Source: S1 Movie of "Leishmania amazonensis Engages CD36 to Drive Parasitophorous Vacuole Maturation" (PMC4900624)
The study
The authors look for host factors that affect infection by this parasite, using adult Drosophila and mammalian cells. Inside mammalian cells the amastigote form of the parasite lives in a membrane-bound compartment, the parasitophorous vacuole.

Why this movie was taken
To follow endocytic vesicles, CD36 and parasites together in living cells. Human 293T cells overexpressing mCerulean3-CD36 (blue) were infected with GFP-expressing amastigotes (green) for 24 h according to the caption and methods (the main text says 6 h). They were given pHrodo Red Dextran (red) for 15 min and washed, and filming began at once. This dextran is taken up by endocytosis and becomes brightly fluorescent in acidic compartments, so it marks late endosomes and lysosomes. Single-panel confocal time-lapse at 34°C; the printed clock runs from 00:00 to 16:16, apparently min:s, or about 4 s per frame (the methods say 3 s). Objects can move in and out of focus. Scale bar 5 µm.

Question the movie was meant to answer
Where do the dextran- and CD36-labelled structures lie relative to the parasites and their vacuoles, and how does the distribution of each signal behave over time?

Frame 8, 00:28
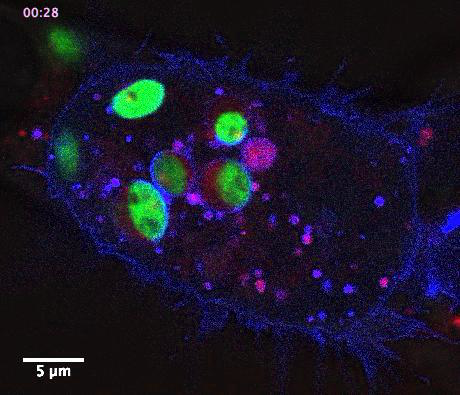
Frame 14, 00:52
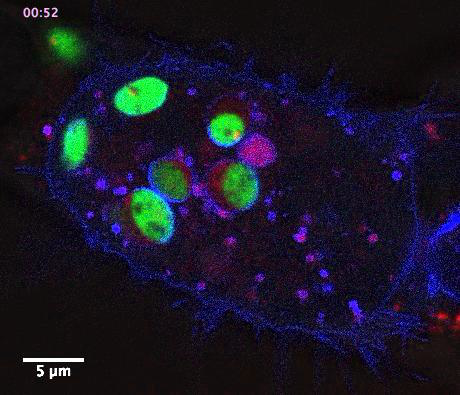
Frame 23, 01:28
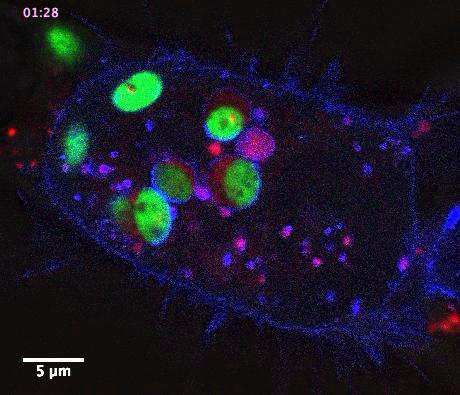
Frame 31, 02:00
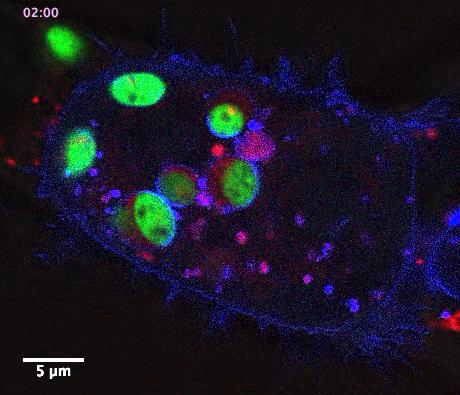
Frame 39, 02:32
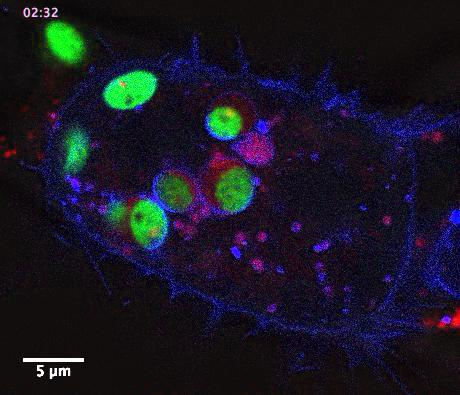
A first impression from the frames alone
The round parasite may turn through more than half a circle inside its vacuole while the CD36 crescent barely moves. Seen: the dextran-channel spot in this parasite lies at its lower right at frames 7-14, upper right at frames 21-23, the top at about frames 28-56, upper left at frames 63-71, and the left edge at frames 84-98. Over the same time the CD36 crescent stays along the lower and lower-left edge, shifting only by some tens of degrees. If it is one spot fixed in the parasite, the parasite rotates against its crescent. Inference: CD36 would then gather at whichever surface touches the vacuole membrane, or be held by a host-side cue, and not be a patch carried by one parasite pole. The notes left these alternatives open and treated the spot as stationary over short times. Other explanations are an organelle moving inside the parasite, a lumenal pocket sliding around it, two different spots (the change between frames 14 and 21 matters most), or out-of-plane tilt.

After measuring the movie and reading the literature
Parasite turns while its host receptor patch stays
In one Leishmania parasite in one film, the parasite turned and tipped over inside its vacuole within about six minutes while the crescent of host CD36 protein beside it stayed almost where it was; why it turned, and whether one end stayed anchored, is not known.

This is one parasite in one film, with no pole marker and no depth series. Those missing tests limit everything below.

Leishmania amazonensis amastigotes are thought to become fixed to their vacuole membrane by the posterior pole, and the paper shows host CD36 gathered at the contact. Does the CD36 crescent belong to a piece of parasite surface, or to the side where membrane and parasite touch? A parasite that turns offers a natural test.

The turning is real in this parasite. Its dextran-positive spot moves without a jump through the critical frames 14-21 and ends about 240 degrees round the section from its start. Two further features agree. A dark hole in the GFP keeps its distance to the spot through frame 59 while the line between them turns 120 degrees. GFP texture with the spot masked out turns 104-117 degrees the same way in six of six variants, each with one step of near-zero correlation. The CD36 crescent shifts about 20-35 degrees the opposite way, wandering over 42 degrees, and the cell does not turn.

"More than half a circle" is not established as body rotation. The section lengthens from 17 x 16 to 24 x 16.5 pixels and the hole crosses its centre, so the parasite also tips into the image plane. After frame 63 the hole-spot distance halves and its direction reverses, and texture stops advancing while the spot continues. That last part may be tilt or movement inside the parasite.

The pattern was not shown to repeat. In the larger lower parasite the CD36 direction swung by about 100 degrees while texture turned about 30, with neighbours contaminating the reading. The lower-left parasite looks as if it tips behind a lasting crescent, by eye only.

So for this parasite the idea that CD36 is carried by a fixed patch of its flank is unlikely. Independence from the posterior pole is untested: a spin about the long axis with the posterior end anchored out of plane would fit the paper. Slip over a standing patch, continuous re-recruitment and the cause of turning are all untested.

The paper partly anticipates this: it places early clusters at the contact point irrespective of pole and has them reorient later, from still images, yet calls the posterior association stable at 24 h. It uses this movie for vesicle fusion. What remains new is live turning relative to a crescent. Phagosome-rotation work takes cargo and membrane to turn together. Fast volumetric imaging with a kinetoplast or flagellar-pocket marker, and photobleaching of the crescent, would decide it.

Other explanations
1. Spin about the parasite's long axis with the posterior pole still anchored out of plane. For: the section is nearly round at first, so the long axis is probably steep; it would keep the paper's posterior anchoring true. Against: after f63 the long axis lies largely in plane and the crescent covers one end plus a flank, though which end is unknown. Not excluded, about 0.4; it is a form of the turn, not a denial of it.
2. Organelle or dextran spot moving in a still parasite. Against: hole and masked texture also turn, at constant hole-spot distance to f59. For: after f63 distance halves and direction reverses, and texture plateaus while the spot moves on. Whole event about 0.07; the last 50-75 deg of spot angle about 0.4.
3. Two spots or a splice at f14-21. Against: continuity. About 0.02.
4. Lumenal pocket sliding round the parasite. Against: spot lies inside the GFP outline (r about 8-13 px) and is far brighter than the lumen; a pocket above or below the section is not wholly excluded. About 0.04.
5. Tilt or focus drift alone, with landmarks entering and leaving the section. For: elongation, second dark hole near f50, hole crossing the centre. Against: 120 deg turn of the hole-spot vector at fixed length. It certainly contributes; as sole cause about 0.12.
6. Whole-cell or stage rotation. Against: at most 1 deg. Below 0.01.

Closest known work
Nearest: PMC4900624 (source, opened): CD36 crescent at the contact point, pole-independent early and reoriented later, from still images; posterior association called stable at 24 h. Left as new: in one live parasite, body turning relative to a crescent within minutes.
PMC3279510 (opened, by keyword): L. amazonensis vacuoles live; LAMP1 apparently higher where posterior poles touch the membrane; the passages returned do not describe amastigote turning.
PMC2998430 (opened, by keyword): live vacuole fusion and motile L. major promastigotes; not amastigote turning.
PMC9512794 (opened, by keyword): rotating bead cargo in phagosomes, held to turn together with its tightly wrapped phagosome; here cargo turns relative to a membrane patch.
PMC10128032 (opened, by keyword): intracellular T. cruzi amastigotes beat a short flagellum; other parasite, in cytoplasm.
PMC9024700 (opened, by keyword): says the Leishmania amastigote flagellum is not motile and often touches the vacuole membrane.
PMC4524717 (opened, by keyword): promastigotes in liposomes.

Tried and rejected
First hole tracker jumped to a dark notch near the spot at f49-61; redone with the spot excluded and 5-frame averaging. Unmasked GFP correlation (+147) replaced by the masked version. Correlation with 8-frame steps lost lock (sum only +34, correlations down to 0.21). Other parasites: top-left tracker filled its search disc and is void; lower-left seed merged two touching parasites and its CD36 direction jumped, void; lower parasite started on a merged object but was separated by f22, and its later numbers are reported as evidence that the pattern does not simply repeat. Spot maxima after about f108 are noise. Ten searches found no report of an amastigote turning against a membrane patch; the search covers titles and abstracts of open papers only and the papers were read by keyword, so absence is weak evidence.

